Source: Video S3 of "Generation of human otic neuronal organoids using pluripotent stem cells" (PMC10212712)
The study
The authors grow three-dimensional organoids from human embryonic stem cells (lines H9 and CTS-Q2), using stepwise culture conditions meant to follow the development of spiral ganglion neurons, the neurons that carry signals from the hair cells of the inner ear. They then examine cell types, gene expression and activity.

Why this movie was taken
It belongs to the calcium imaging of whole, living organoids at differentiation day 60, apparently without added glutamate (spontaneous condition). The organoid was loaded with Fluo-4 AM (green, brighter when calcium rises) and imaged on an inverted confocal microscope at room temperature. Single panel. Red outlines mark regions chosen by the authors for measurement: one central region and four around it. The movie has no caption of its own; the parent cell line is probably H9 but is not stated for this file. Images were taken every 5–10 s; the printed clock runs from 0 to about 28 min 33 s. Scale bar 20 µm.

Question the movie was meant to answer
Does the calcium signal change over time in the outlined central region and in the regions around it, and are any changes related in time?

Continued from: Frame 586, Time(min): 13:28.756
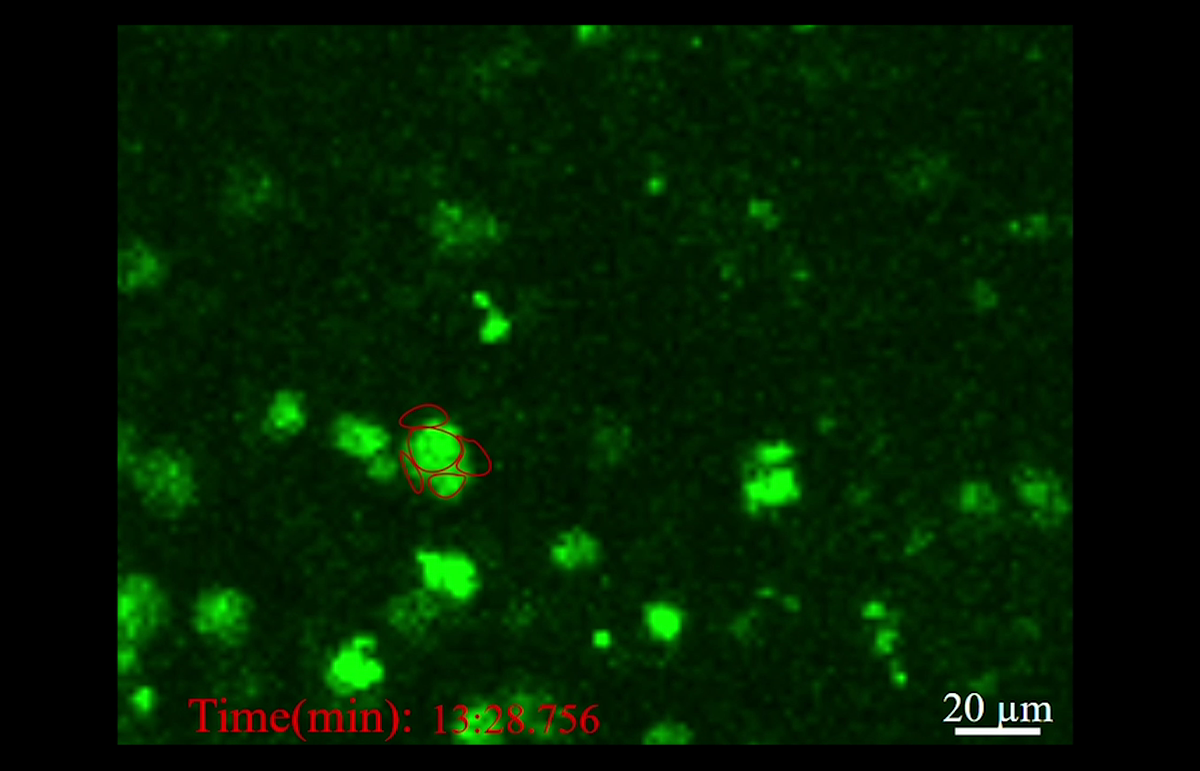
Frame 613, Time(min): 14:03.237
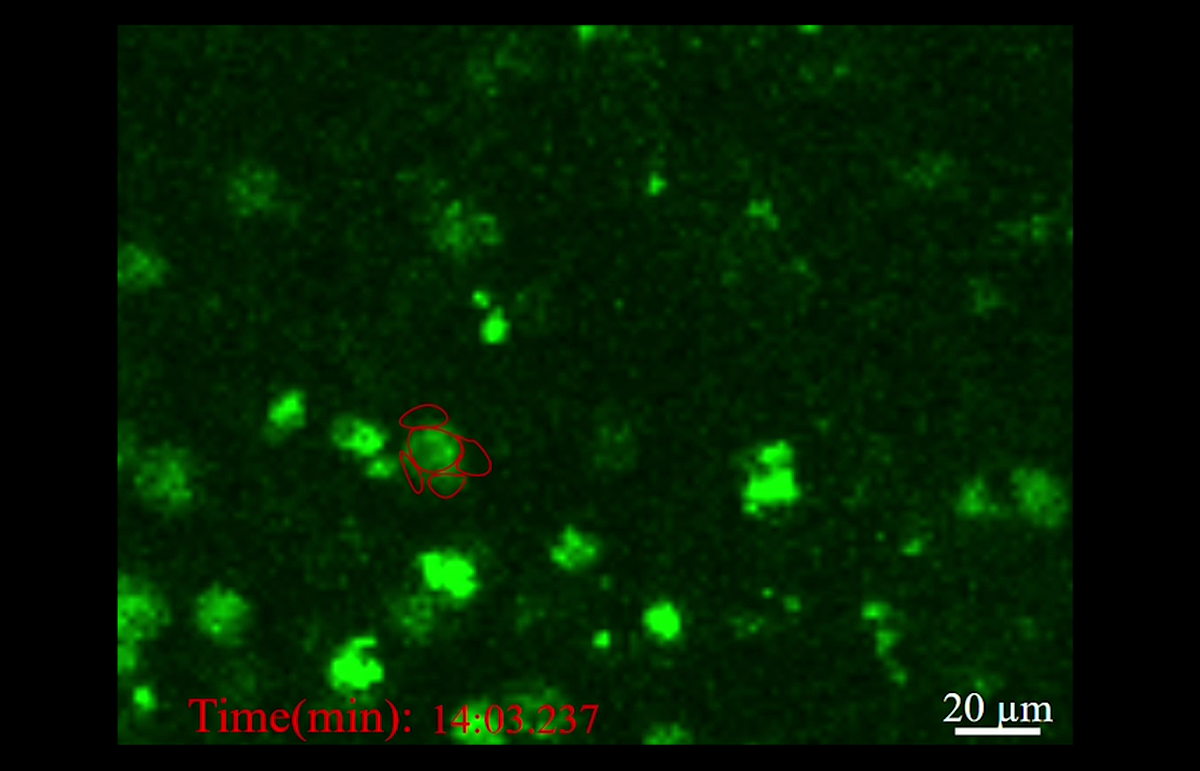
The central cell is clearing its fifth calcium load, so the source that opened abruptly has probably closed again, leaving pumps and exchangers to work against buffered calcium. Its signal is brightest at 13:29, falls clearly through 13:37 and 13:46, and is close to rest by 14:03. This recovery is faster than after the fourth event, when calcium stayed high for nearly a minute, so the source seems to have closed sooner.

The lower surrounding region, which lit up strongly this time, starts down over the same samples but clears more slowly, and still glows above its resting level at 14:03 when the core has nearly recovered. Starting slightly earlier and finishing later, this lobe handles calcium partly on its own terms. A narrow process or bulge of the central cell, or a tightly coupled neighbour, could behave this way; simple blur could not. The upper and right regions return to their dark state, and the adjacent pair shows no delayed rise, so the event again appears local. The upper-left ring cell has another small, drawn-out rise near 13:37.

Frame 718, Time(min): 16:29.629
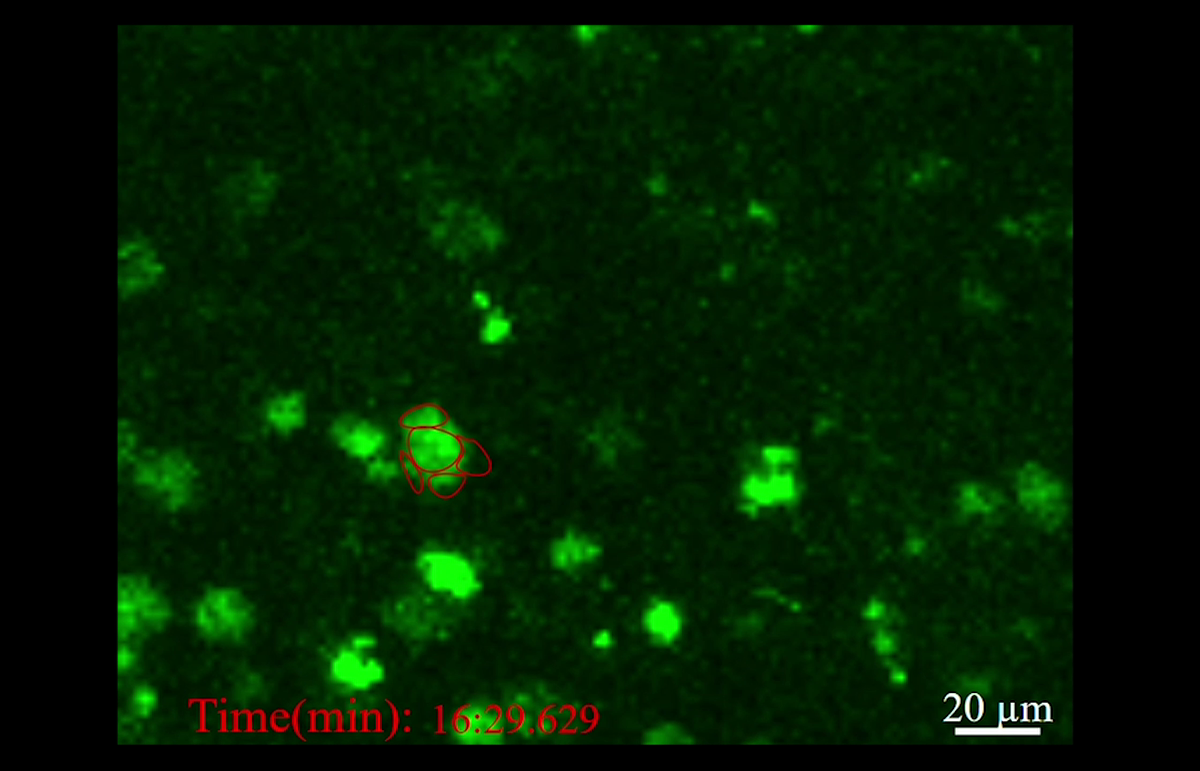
The central cell fires a sixth calcium rise after about two minutes of rest. Its signal stays modest and nearly flat from 14:12 through 16:12, starts up at 16:21 and is strong by 16:30, so the climb took about 17 s. The onset comes about three minutes after the fifth, within its usual range. That still fits a source that must recover before it can open again, such as ER stores or a bursting membrane.

The upper surrounding region now lights up across most of its area, having changed little in the fifth event, while the lower region brightens mainly next to the core. The upper lobe again leads slightly: it is above rest by 16:12, when the core has hardly moved. So separate parts of the surroundings, touching cells, processes or bulges, are recruited in turn and can start just before the core. A shift in focus is unlikely, because other cells keep their brightness.

The larger cell of the adjacent pair has its own rise between 15:38 and 15:55, over by the time the core fires. The upper-left ring cell peaks near 15:29; its rises have come about every 110 s so far, a different and steadier rhythm than the core's.

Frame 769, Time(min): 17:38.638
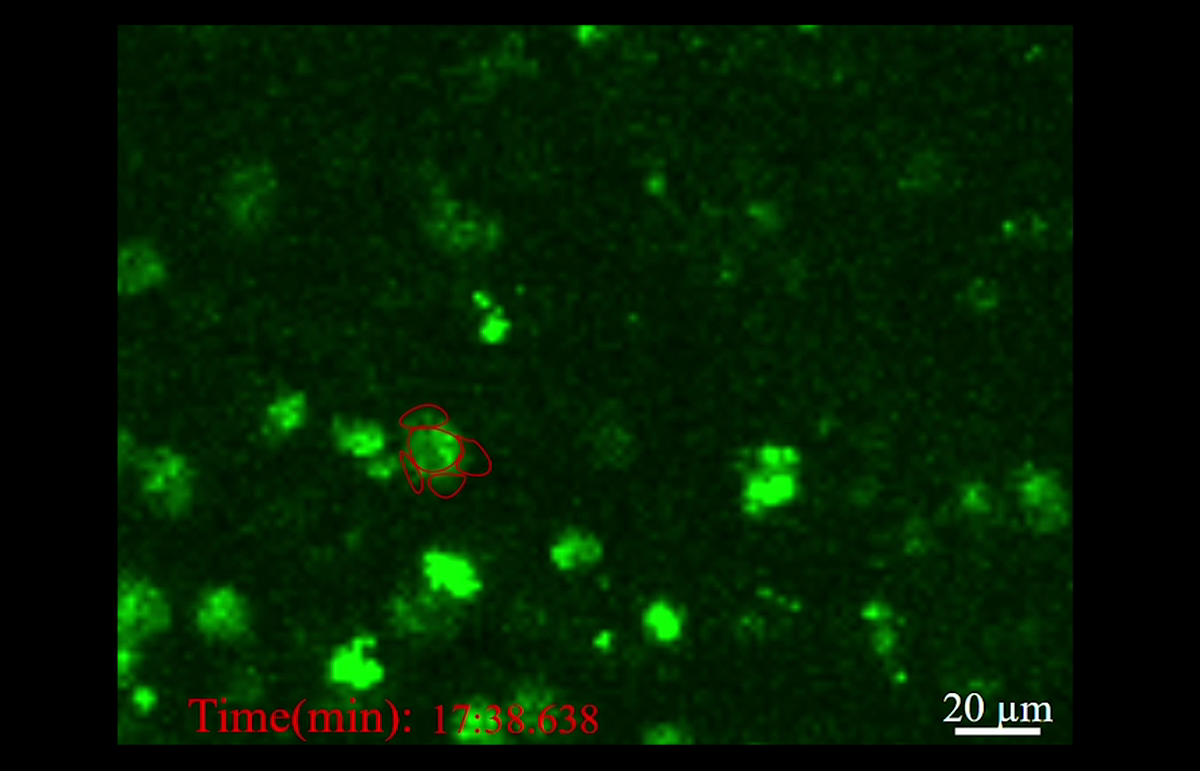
The central cell is clearing its sixth calcium load, and no new event starts in it or its immediate neighbours. Its signal is strongest at 16:30, slips through 16:38 and 16:47, then hangs on a raised plateau from about 17:04 and is still above rest at 17:38. The fifth event was cleared within about half a minute, so this slower recovery suggests that some entry or release continues after the main burst, or that pumps work against a slowly emptying buffer. Nearby bright cells hold roughly steady, which argues against focus loss or bleaching as the cause of the fall.

The upper surrounding region, lit widely at 16:30, also declines gradually and keeps a faint glow at 17:38. A thin lobe or process of the same cell would do this, as would a closely coupled neighbour, so the shared slow decline does not settle why the event's reach varies. The adjacent pair shows no delayed rise, giving no sign of onward relay. The upper-left ring cell has another brief rise near 17:30, while the core is falling.

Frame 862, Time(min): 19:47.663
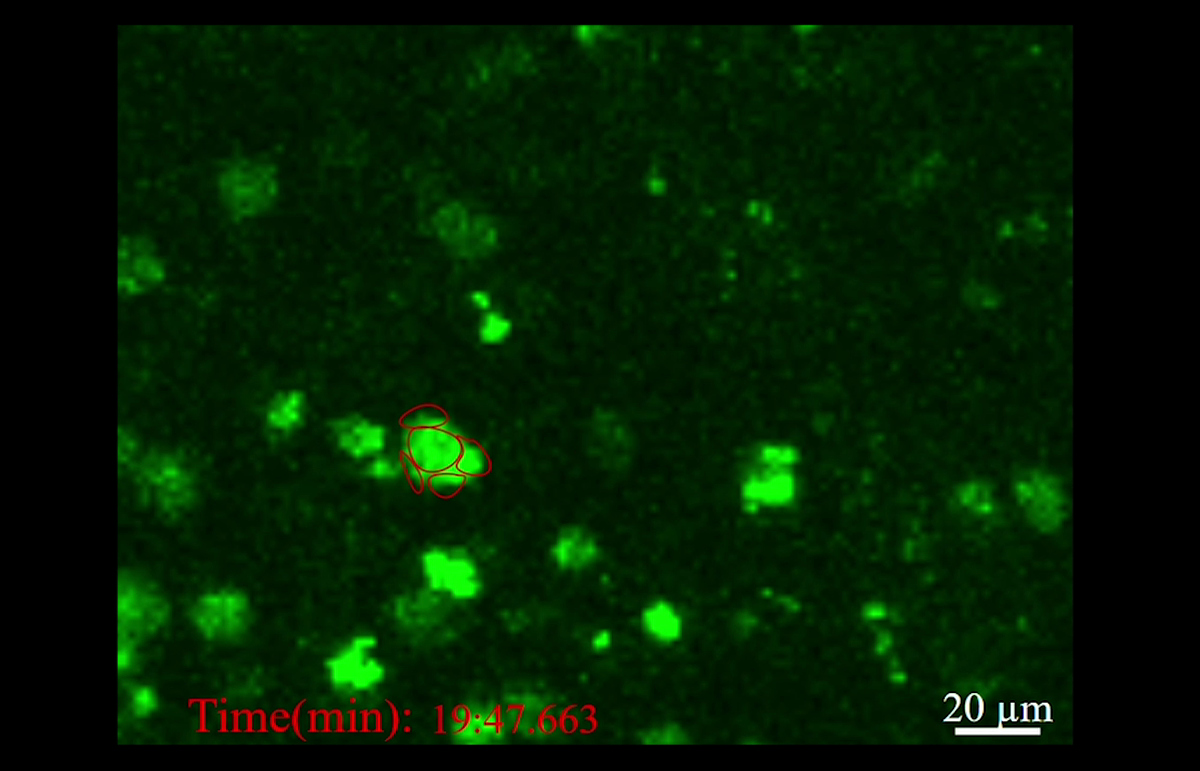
The central cell fires a seventh calcium rise after a quiet rest. Its signal settles slowly after 17:38, stays low and almost flat from 18:39 through 19:39, then is very strong by 19:48, so most of the climb fits within one 9 s sample. The onsets of the sixth and seventh events are about 3 min 20 s apart, the longest gap so far. Seven events with no progressive weakening suggest that the cell restores its calcium gradients between them, whether by refilling ER stores or by recovering between spike bursts.

The right surrounding region now brightens strongly next to the core, its inner part as bright as the core itself, with smaller rims in the other regions. Since the lower region stood out in the fifth event and the upper in the sixth, variable recruitment of touching cells, processes or bulges gains support. This time core and lobe rise in the same sample, so any order is hidden. The adjacent pair stays steady. The upper-left ring cell peaks near 19:30, before the central rise is visible, but its lead has varied too much across events to suggest a trigger.

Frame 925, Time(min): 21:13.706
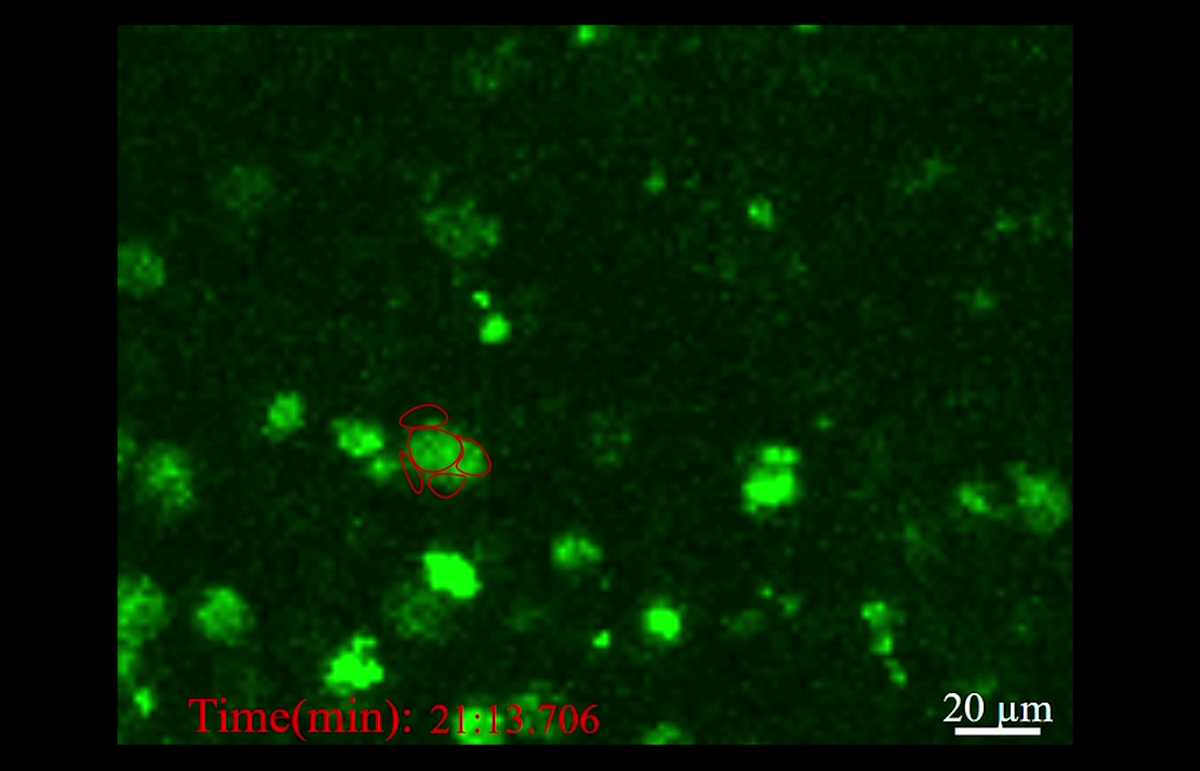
The central cell completes its seventh and largest calcium rise and then clears it slowly. Core and right lobe had climbed together by 19:48, and both are at or near the display limit by 19:56, so neither can be said to lead here. Saturation hides the true height of both.

Calcium in the core stays high through 20:13, then falls through 20:22 and 20:39 to a modest level by 21:14. Entry or release therefore probably lasted longer than in the third event before pumps and exchangers prevailed. The right lobe holds out longer: it is still near its maximum at 20:22 and keeps about half of its rise at 21:14, when the core has lost about two thirds. Its outer border stays roughly in place while it dims, so it fades rather than being drawn back into the core. A touching neighbour, or a part of the cell with weaker calcium removal, would fit; a quickly retracting bulge fits less well. The adjacent pair shows no clear delayed rise. The upper-left ring cell fades through the same period on its own course.

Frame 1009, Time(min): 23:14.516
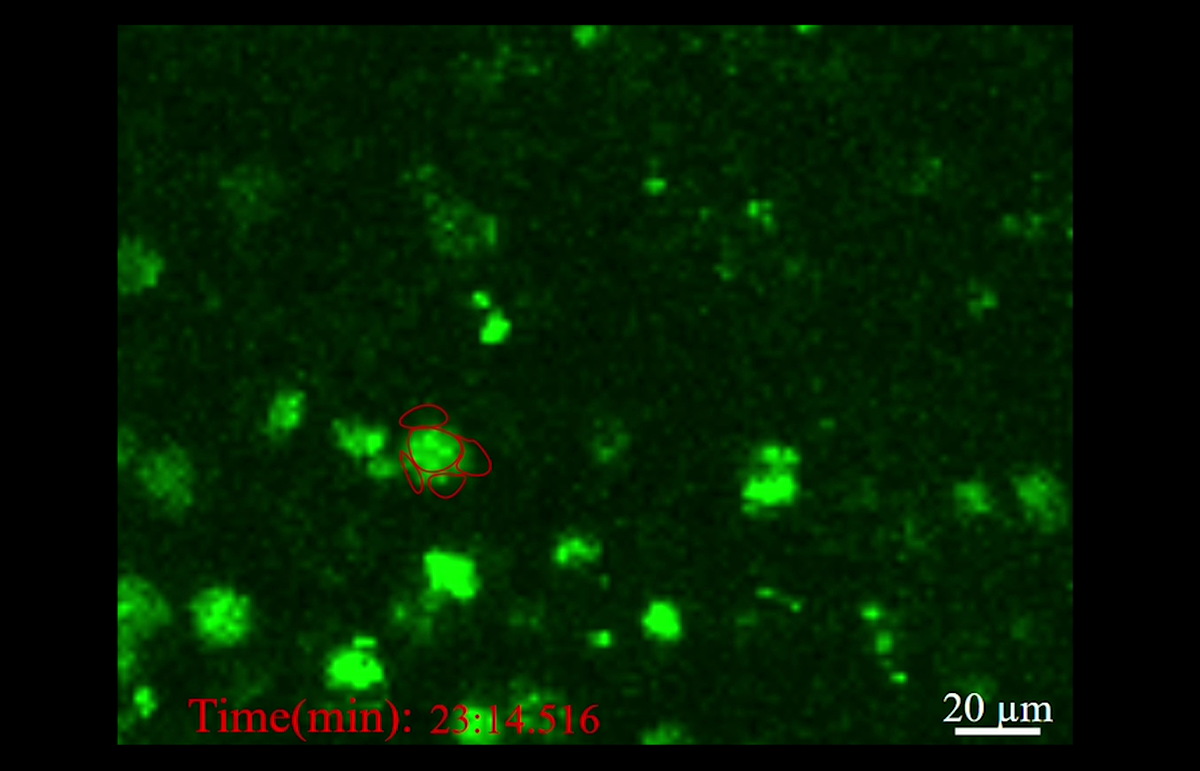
The central cell runs an eighth calcium rise, this time with a stepped start rather than a sudden one. It finishes clearing the seventh event by about 21:57, lifts to a slightly raised plateau at 22:31–22:57, then climbs over two samples to a bright level at 23:14, about 3 min 18 s after its last peak. The small first step could be a failed or partial release that did not reach threshold; the leftover signal in the right region lifts slightly with it.

The core is then bright while the upper, right and lower regions stay mostly dark, and the left region shows only a rim of the kind seen in earlier events without a lobe there. The cell can apparently complete its main rise with little help from the surrounding lobes.

A round cell about 65 µm away, toward the lower left, also brightens from 23:06, but the adjacent pair stays steady. One overlap without response in between is probably coincidence. The upper-left ring cell rises briefly near 21:48, well before the central onset.

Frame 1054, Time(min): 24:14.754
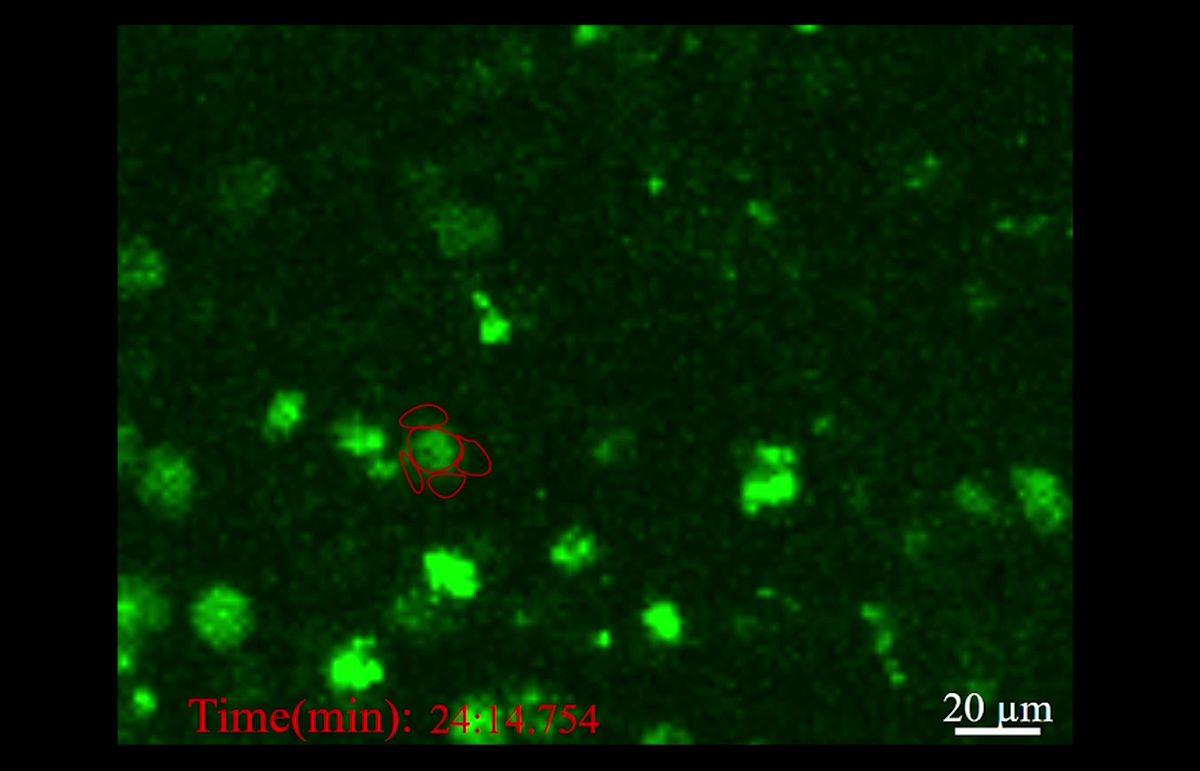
The central cell has already finished raising calcium and is now clearing it, without recruiting a lobe in its surroundings. Its signal stays near its 23:14 level through 23:32, slips by 23:40 and 23:49, and is back at rest by 24:15. The left region keeps a thin rim next to the core and the other three stay mostly dark, with no delayed rise. The core can therefore complete a cycle without them, so they are probably not needed to sustain it.

This eighth event is weaker than the seventh, perhaps because less calcium was released or entered, but it is stronger than the first two. Strength alone does not decide whether a lobe joins, since the weaker first two events lit one.

The round lower-left cell peaks around 23:23 and declines more slowly, remaining raised at 24:15, so it controls its own recovery. The upper-left ring cell peaks near 23:23, this time after the central onset, further evidence against a fixed order between them. The right-edge cell is starting a small new rise at the end.

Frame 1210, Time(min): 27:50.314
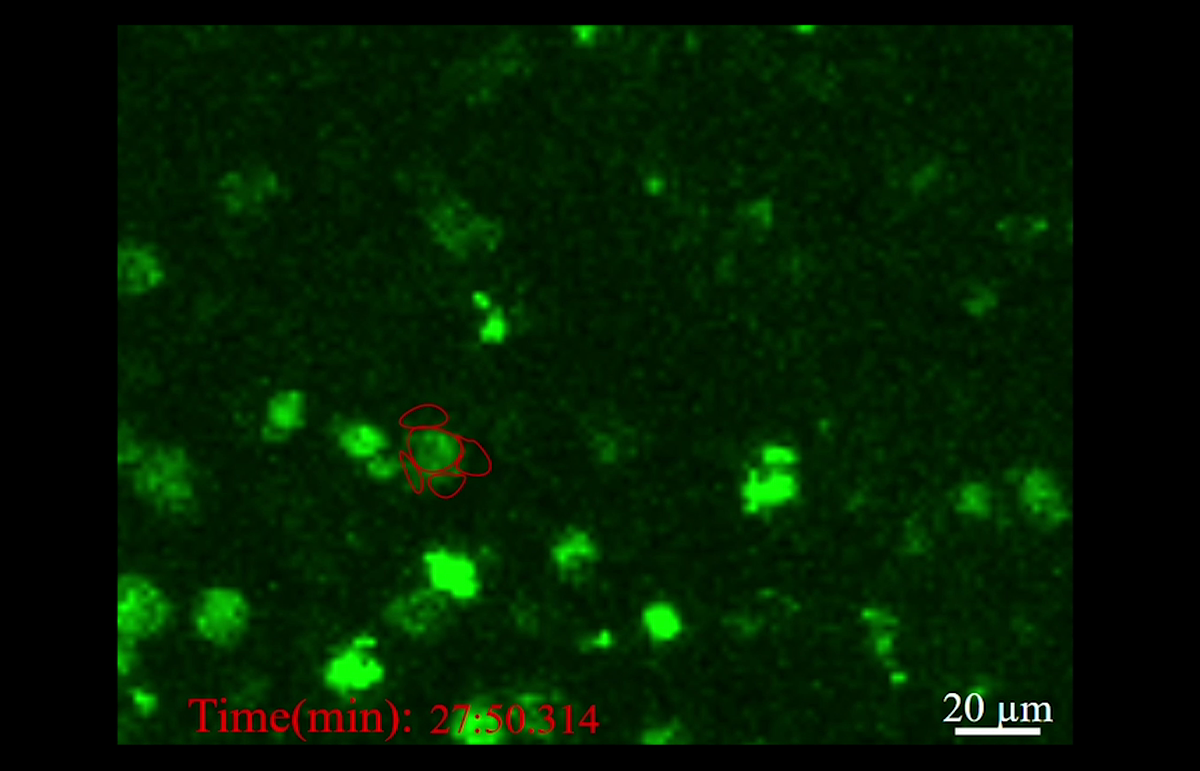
The central cell fires a ninth calcium rise, so its rhythm continues. After a small rebound near 24:49 it rests by about 25:23, begins to climb at 25:58, peaks at 26:07 and stays raised through 26:24, then is back at rest by about 27:07. The onset comes almost three minutes after the eighth, within the usual range. This rise is the weakest of the nine, though only a little below the first two, so it is no clear sign of exhaustion.

The left surrounding region now lights up together with tissue just beyond it, a place that showed at most a rim in earlier events. It leads: it is already rising at 25:49, while the core is still at rest, and it keeps some signal after the core has recovered. The upper, right and lower regions barely change. As in the first, fifth and sixth events, a lobe beside the core starts about one or two samples ahead, which makes input from a touching neighbour or a process a serious possibility.

The upper-left ring cell rises near 25:15 and 27:07, again about 110 s apart and out of step with the core. The right-edge cell has a small rise around 24:23 and the round lower-left cell is back at rest by about 24:32.

